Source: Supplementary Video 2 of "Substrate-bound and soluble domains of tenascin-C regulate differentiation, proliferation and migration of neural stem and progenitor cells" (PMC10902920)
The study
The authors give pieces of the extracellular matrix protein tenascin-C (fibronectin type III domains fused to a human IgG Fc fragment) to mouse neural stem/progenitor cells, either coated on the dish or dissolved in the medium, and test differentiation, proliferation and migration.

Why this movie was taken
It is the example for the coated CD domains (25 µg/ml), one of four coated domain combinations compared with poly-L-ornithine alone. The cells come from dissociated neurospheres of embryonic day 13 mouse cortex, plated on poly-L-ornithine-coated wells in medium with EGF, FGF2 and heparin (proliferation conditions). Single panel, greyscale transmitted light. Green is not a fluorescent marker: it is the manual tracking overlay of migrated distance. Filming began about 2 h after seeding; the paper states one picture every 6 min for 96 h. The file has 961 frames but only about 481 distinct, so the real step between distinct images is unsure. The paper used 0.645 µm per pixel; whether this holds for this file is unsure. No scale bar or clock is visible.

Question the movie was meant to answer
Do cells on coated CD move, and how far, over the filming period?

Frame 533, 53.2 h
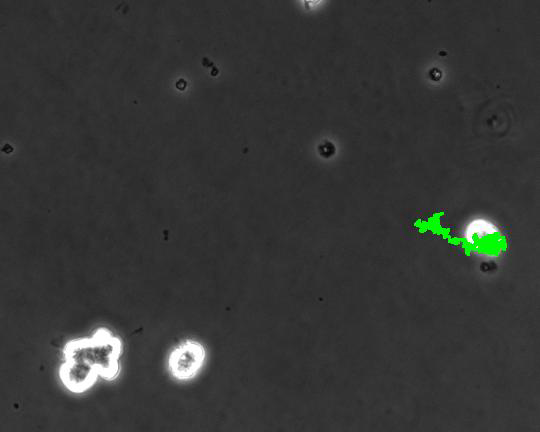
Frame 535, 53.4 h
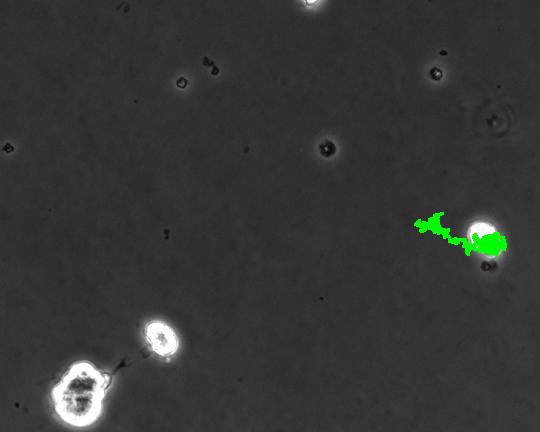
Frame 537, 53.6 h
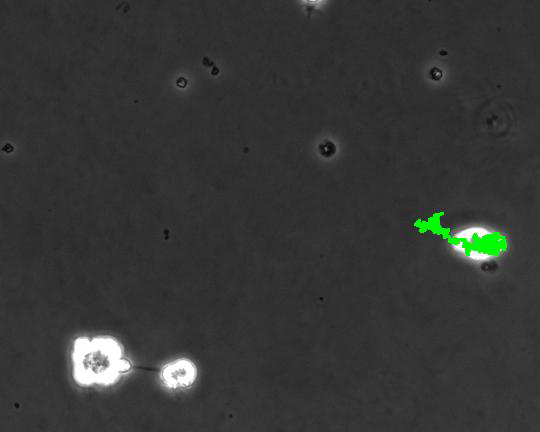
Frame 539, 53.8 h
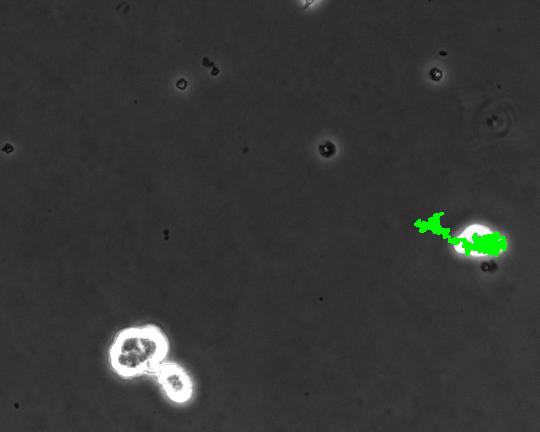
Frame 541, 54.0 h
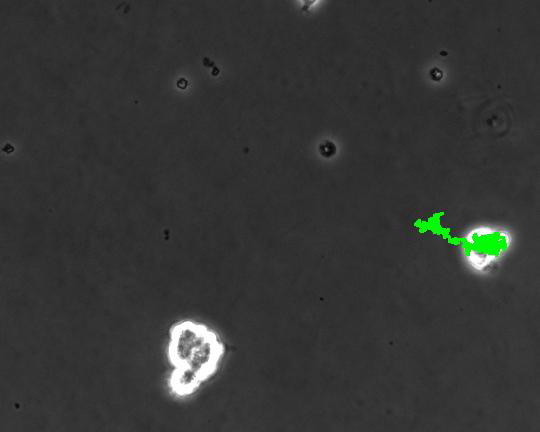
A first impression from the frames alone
A process becomes a straight strand between two bodies, which then close and join within about 0.8 h. Seen: a splayed process springs from a small clear marginal cell and ends short of the oval unit at 53.4 h. It is a straight strand between the two bodies at 53.6 h. By 53.8 h the strand is gone, the small cell is wedged at the junction and the cluster has moved most of the gap, while the oval unit shifts little and elongates. A broad seam follows at 54.0 h. Inference: one marginal cell may act as a winch that hauls a weakly gripping group toward a better anchored partner, so aggregation may be active capture and not only chance collision. Independent crawling with a slack process would look similar.

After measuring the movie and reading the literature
Strand links two stem-cell clumps before merging
In 1 of 14 examined mergers of mouse neural stem-cell clumps, a straight thin strand spanned the gap just before they joined, but the joined clump then moved just as far in the next image, so it is not shown that the strand pulled them together.

Untested first: nobody can tell from this film whether the strand was attached or under tension. That needs fast imaging, cutting and myosin II inhibition.

The event itself is real. In embryonic mouse cortical progenitors on coated tenascin-C CD domains, a small clear cell at the edge of a large aggregate extends a splayed process toward a smaller oval unit, which has its own short tuft facing it (frame 535, gap 50 px). One image later a straight dark strand crosses the whole 31 px gap. In the next image the strand is gone and the clear cell sits where the bodies meet; then there is one outline. Static debris stays within about a pixel and no decoded frame repeats.

Does the strand haul? For it: in the closing step the cluster moves about 42 px and the oval unit under 10. That step is joint highest of 54, and the cluster's steps had risen from 4-32 px to 32-42 px at about the time processes became visible. Against it: the fused body moves another 42 px the same way with no gap left, and the oval unit had moved about 38 px one image earlier, so it was no fixed anchor. Only one pre-strand step (36 px) is free of the third unit's joining. The speed test is therefore undecided. The cause of the movement is also unknown: steps of about 27 um per image, if the paper's pixel size holds, far exceed the 5-10 um/h quoted for neurospheres, so loose bodies may be partly carried.

Across main and four other movies I looked at 14 mergers. A taut strand preceded 1, the target. A long bent process preceded 1, on coated domain 78 (Video 3). Short facing processes preceded about 3, including one on plain poly-L-ornithine. This is an incomplete list sampled at one image per closure, so it gives no rate; it does show that facing processes are not confined to coated CD. Video 8 was opened but not analysed.

The source passages read, Figs 10 and 11 and Data_Sheet_1 do not mention strands or capture; other figures were not opened. The nearest paper, PMC3367915, shows filopodial adhesion and fusion of neural stem-cell groups held in an optical trap. PMC5338862 shows bridging cells pulling melanoma aggregates together. What is left as new is one spontaneous long strand between neural progenitor aggregates.

My reading: exploratory contact between bodies already moving, about 55%; contractile hauling about 28%.

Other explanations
(1) Contractile capture, the first reader's winch: about 28%. For: straight strand, gone as the bodies close; small process-bearing cell at the junction; the cluster moves within about 23 degrees of the strand axis and the partner only 9.5 px; steps rise as processes appear. Against: n=1, no force test, fused body moves on equally far, partner mobile one step earlier; in the published melanoma winch the smaller body is pulled (PMC5338862), here the larger moved.
(2) Chance collision or passive carriage with a process merely overlapping the partner: about 13%. For: large steps of loose bodies, strandless mergers. Against: one straight line ends at each body and the same marginal cell lies at the junction.
(3) Tether left from an earlier split: about 3%. For: the strand detector scores a separating pair in Video 3 (frames 537-539) better than the target, though no clear strand is visible there. Against: at 529-533 no link is seen between the target bodies.
(4) Drift or decoding artefact: about 1%; static debris fixed to about 1 px, no repeated frames.

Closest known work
Nearest, opened: PMC3367915, neural progenitor/stem cells and neurospheres: filopodia-mediated adhesion (many >6 um, up to 12 um), contraction with oscillating distance, actin dependence, neurosphere fusion. Same: process contact before neural stem-cell groups stick. Differs: brought together by optical trap, seconds, single cells.
PMC5338862 (opened): melanoma aggregates in Matrigel joined by a single facilitator cell or cable that contracts. Same: one cell bridges two aggregates. Differs: tumour cells, 3D gel, hours, smaller body moves.
PMC10483614 (opened): cancer clusters coalesce by actin-rich protrusions, with directionality and myosin tests. Differs: cancer, 3D.
PMC8074759 (abstract only): protrusions help floating A549 cells cluster. Singec 2006 and Mori 2007: not opened, known through PMC3367915.
Left as new: one spontaneous, long (about 31 px) spanning strand between two neural progenitor aggregates on a coated dish before merging.

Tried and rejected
Drift and repeated frames: do not explain it. Speed test for a winch: undecided; no excess over the post-fusion step, but the closing step is joint highest of 54 and only one pre-strand step is clean. Strand detector: finds the target (score 0.88, full coverage), but several other hits score better, including small gaps, a pair moving apart, and touching or dividing cells; it is not specific and only guided viewing. Merger detector: 20 hits, of which 14 were put on sheets plus one added by hand; Video 3 frame 625 was a false hit, leaving 14 mergers. Strands not followed by merging were not counted. The three-cell chain in main at 9-15 h shows a stretched neck between touching cells, not two separate bodies.

